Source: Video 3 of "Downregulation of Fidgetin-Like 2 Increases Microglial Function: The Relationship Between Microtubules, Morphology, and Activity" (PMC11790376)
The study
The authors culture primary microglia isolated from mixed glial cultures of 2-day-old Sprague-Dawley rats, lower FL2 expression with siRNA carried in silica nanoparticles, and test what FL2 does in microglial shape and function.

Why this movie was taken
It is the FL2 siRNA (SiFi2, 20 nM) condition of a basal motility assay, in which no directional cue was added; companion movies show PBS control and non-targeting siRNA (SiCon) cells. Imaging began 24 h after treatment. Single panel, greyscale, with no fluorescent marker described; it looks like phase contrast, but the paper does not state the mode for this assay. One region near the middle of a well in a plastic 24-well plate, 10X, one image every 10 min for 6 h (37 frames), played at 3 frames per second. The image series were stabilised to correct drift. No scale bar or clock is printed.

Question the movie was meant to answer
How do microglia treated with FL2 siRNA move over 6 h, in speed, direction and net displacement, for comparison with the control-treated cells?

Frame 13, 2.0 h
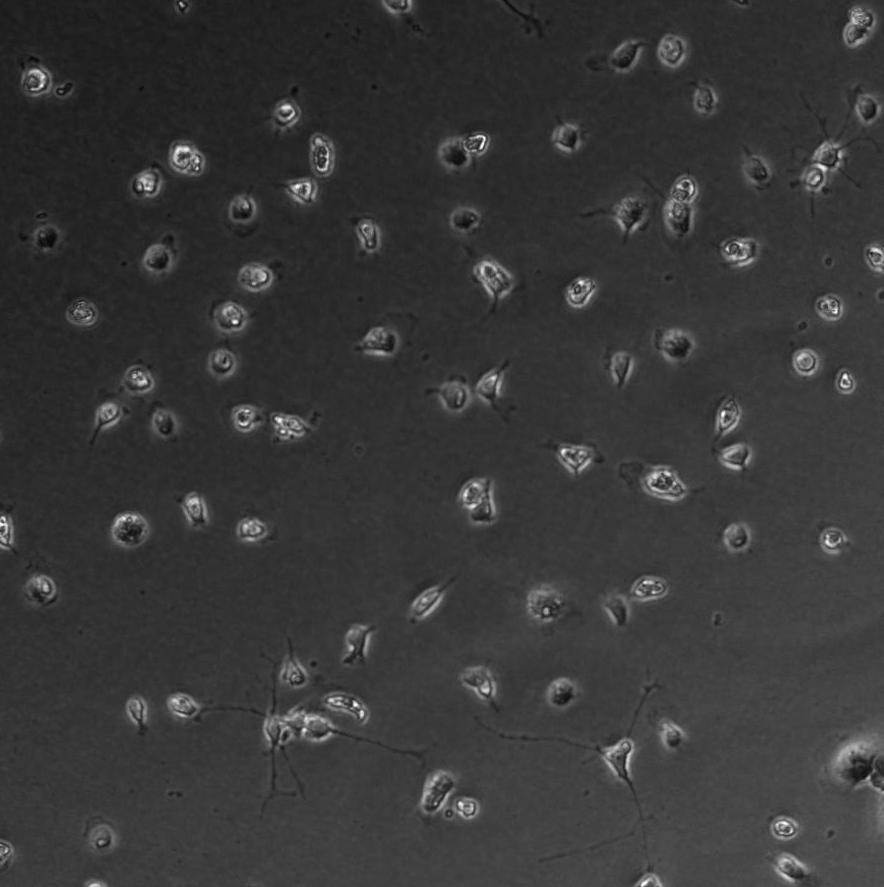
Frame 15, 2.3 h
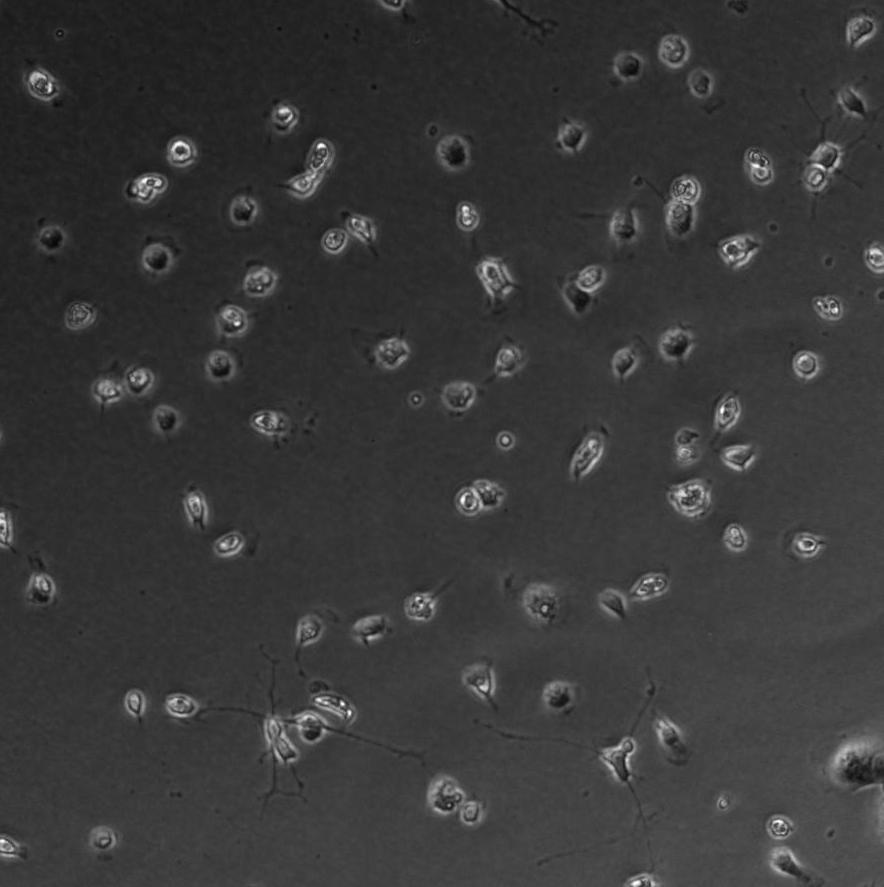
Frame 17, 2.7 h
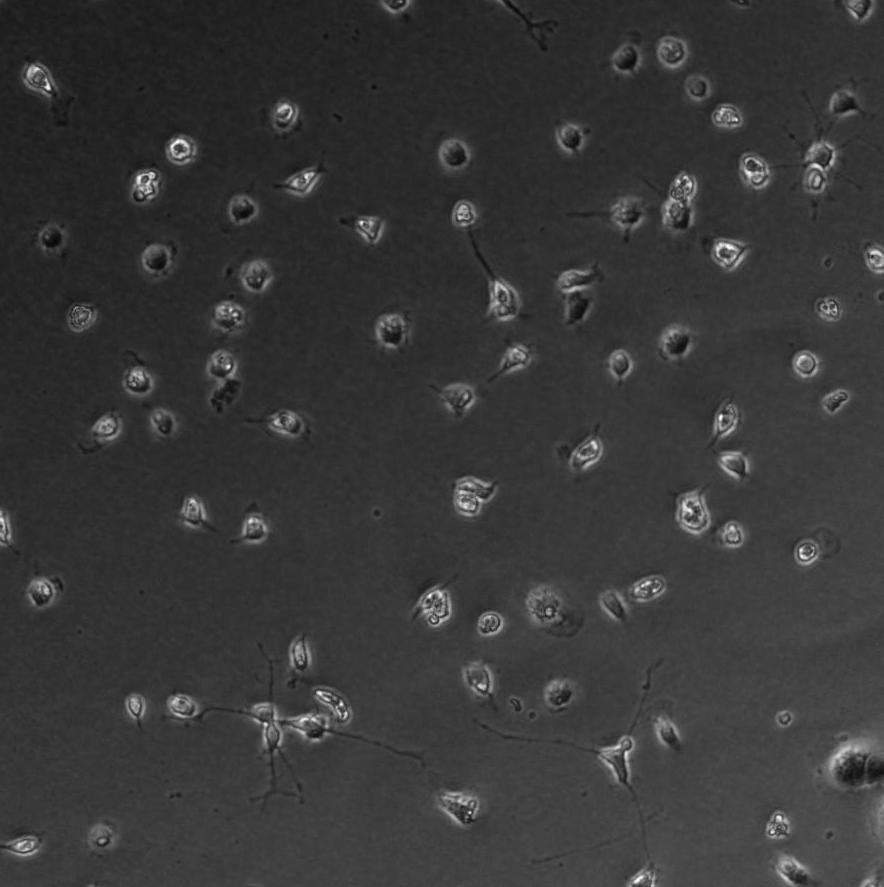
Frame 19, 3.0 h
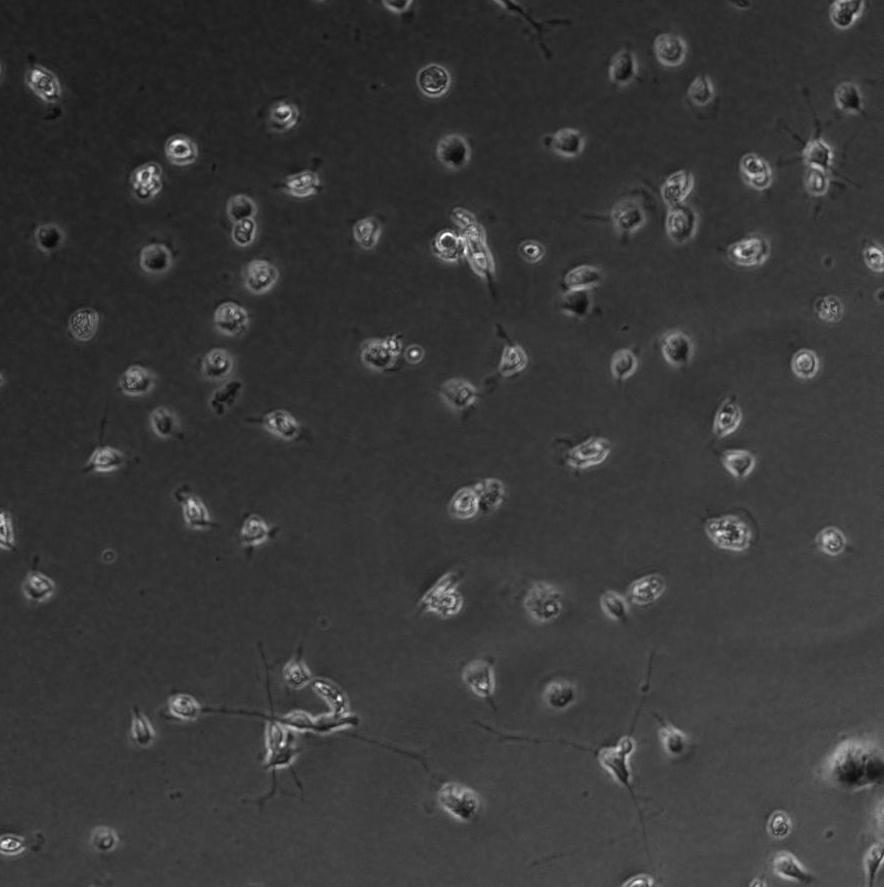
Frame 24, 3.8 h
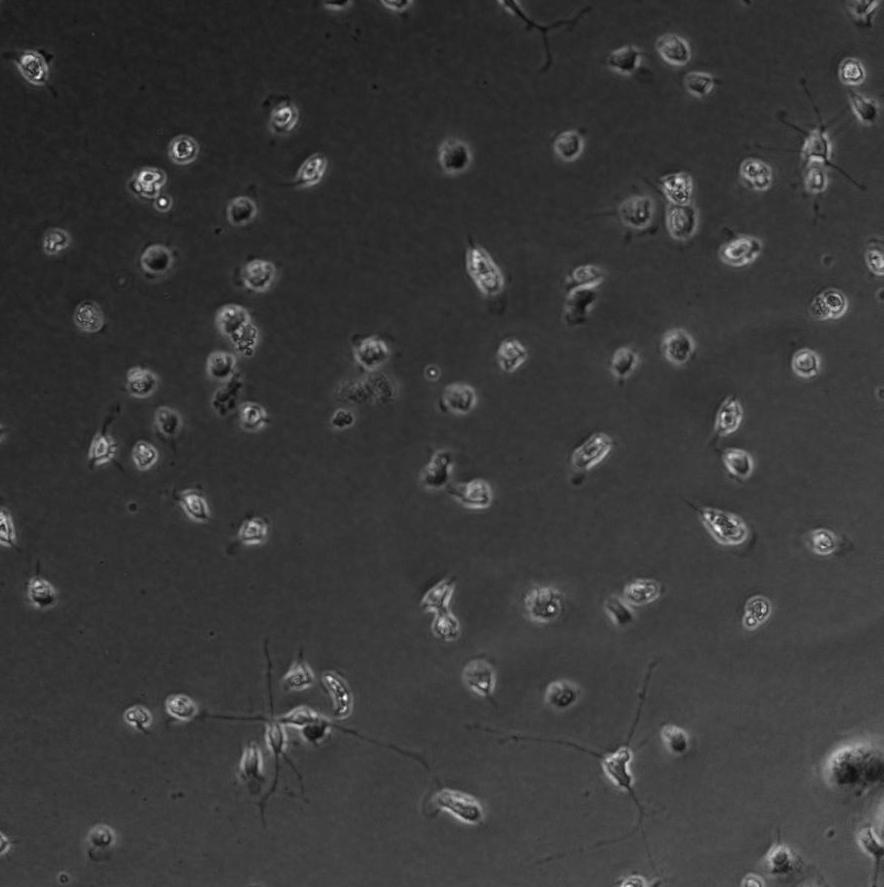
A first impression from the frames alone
Possible cell division: a flat microglia rounds up, then two bodies occupy its site and stay. Seen: at 1.7 h there is one dark, spread cell. At 1.8 h only a small, smooth, round body is visible there. It is elongated at 2.0 h, and at 2.2-2.3 h a bright and a dark body sit side by side. Two apposed bodies remain to 6.0 h. The notes weighed rounding against a loose cell landing but not mitosis. The round body looks smaller than the earlier spread footprint, so a cell simply landing on top should have left a dark rim in view. Known: adherent cells round up for mitosis and split within tens of minutes, and microglia can proliferate in culture. Inference: division explains rounding, elongation and doubling in one sequence, and microtubule severing bears on spindles. Against it, the two bodies differ in phase contrast and no furrow or metaphase plate is resolved.

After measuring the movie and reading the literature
One microglial cell divides during the movie
In a film of cultured rat immune cells from the brain, one cell among about 70 pulls itself into a ball and within 30 minutes becomes two cells that re-spread and stay side by side, most likely an ordinary cell division.

What cannot be tested comes first: without a DNA label or faster imaging, chromosome separation and a nucleus in each body are not shown, and a width profile for a furrow was inconclusive. With that limit, one event, among about 70 objects in one of three movies, looks like cell division.

From 0 to 1.7 h a single spread cell with a blunt process sits at the site. At 1.8 h it is a small smooth ball, at 2.0 h an oval, at 2.2 h two round bodies pressed together, and by 2.7 h two spread cells with processes. They stay side by side to 6.0 h. The footprint falls from about 1508 to 906 px, then rises to about 1814 px for the pair.

The ground vacated at rounding matches empty background, so no flat cell lay in view around the ball. No loose cell is seen approaching, though a landing between frames cannot be excluded. Across three movies, none of 79 arrivals on empty ground was seen to stay. Of three clear round-ups viewed, two left empty sites; only this one ended as two spread cells.

Some measurements pull the other way. The pair is 1.2 times the parent's area; watershed split it in 4 of 7 frames and once unevenly; the oval's axis is close to that of the parent as well as the pair; and the parent was large and two-toned, as two stacked cells might be. The small ball argues against stacking without excluding it. I put division at about 90%.

No other division was found in this movie, PBS or SiCon, but the screens had no independent division to be tested on. One event against none says nothing about FL2 or spindles.

The source paper does not report division. Its movies are analysed for motility, excluding cells in contact with another cell (Fig. 5), and the supplementary figure labelled proliferation plots counts and purity only (Fig. S3).

The nearest paper, PMC12384364, already describes cultured microglia losing processes and rounding just before mitosis. Newborn-rat shake-off cultures contain 2.8% Ki67-positive microglia (411 of 14,634; PMC8019997), so an occasional division is unsurprising (inference). What is left as new is only that one occurred in an FL2-siRNA culture. The observation is real and its interpretation probably right, but the biology is ordinary.

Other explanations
1) The cell rounds up by chance and a loose cell lands beside it and stays: about 0.05. For: loose bodies are common (45 new arrivals on empty ground in f2-31), and a landing between 10-min frames cannot be seen directly. Against: across three movies 3 of 79 arrivals were followed for 6 or more frames, and all 3 on viewing were already attached or crawling cells, so none was seen to stay. The count covers only arrivals on empty ground, not those beside a cell. No approaching body is visible in f11-14.
2) Two stacked cells contract together and separate again: about 0.04. For: two-toned parent, area above the median (1508 against 1181 px), and the pair only 1.2 times larger. Against: one outline throughout f1-11, and a ball of 906 px, about the 16th percentile of objects, too small for two cells side by side. Stacking along the optical axis is not excluded.
3) Rounding before detachment or death: about 0.01. It occurs: of 3 clear round-ups of an attached cell that I viewed, 2 ended in an empty site (SiFi2 (367,226), f22-23; PBS (570,572), f11-14) and 1, this one, ended in two spread cells.
4) Imaging artefact: below 0.01. Neighbours are continuous across f10-15.

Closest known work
NEAREST: PMC12384364 (opened): time-lapse of mouse microglia in culture. States that dividing microglia 'just before mitosis, transiently lost their processes and assumed a round shape', with a division montage and video. Same: loss of processes, rounding, division, live in vitro. Differs: mouse, fluorescent, repopulation after depletion, no FL2 knockdown. LEFT AS NEW: only that one such division happened in a rat culture given FL2 siRNA.
PMC8019997 (opened): shake-off microglia cultures from newborn rats; 411 Ki67+ among 14,634 Iba1+ cells (2.8%), 'capable of proliferation'. Same: species and preparation type. Differs: fixed cells.
PMC8341987 (opened): microglia in adult mouse cortex divide in vivo through an elongated doublet over 4-12 h. Differs: in vivo, slower, often keeping processes.
PMC5034581 (opened): BrdU incorporation by rat microglia in GM-CSF-treated mixed cultures.
PMC11895163 (opened): FL2 siRNA after rat spinal cord injury; cell-cycle and mitosis gene sets go down in tissue, not in identified microglia. It gives no support for more division.
PMC5422983 (opened): no match for proliferation terms.
No paper on FL2 in microglial mitosis turned up.

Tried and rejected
Coincidental loose-cell landing: 79 arrivals on empty ground counted in three movies, none seen to stay.
Rounding as a prelude to detachment: 2 examples found, both ending in an empty site.
More divisions in SiFi2 or controls: two-body template and round-up-then-enlarge screen found none.
Flat cell left around the ball: vacated pixels match empty ground.
Furrow by width profile: inconclusive, since the f12 ball dips as well.
Cell-count rise: object counts fall in all three movies between first and last frame (main 74 to 64, PBS 50 to 45, SiCon 62 to 55); one division would not show.
Ring template: too loose (991, 561 and 369 matches) and not used. Checks gave no usable result and were replaced.

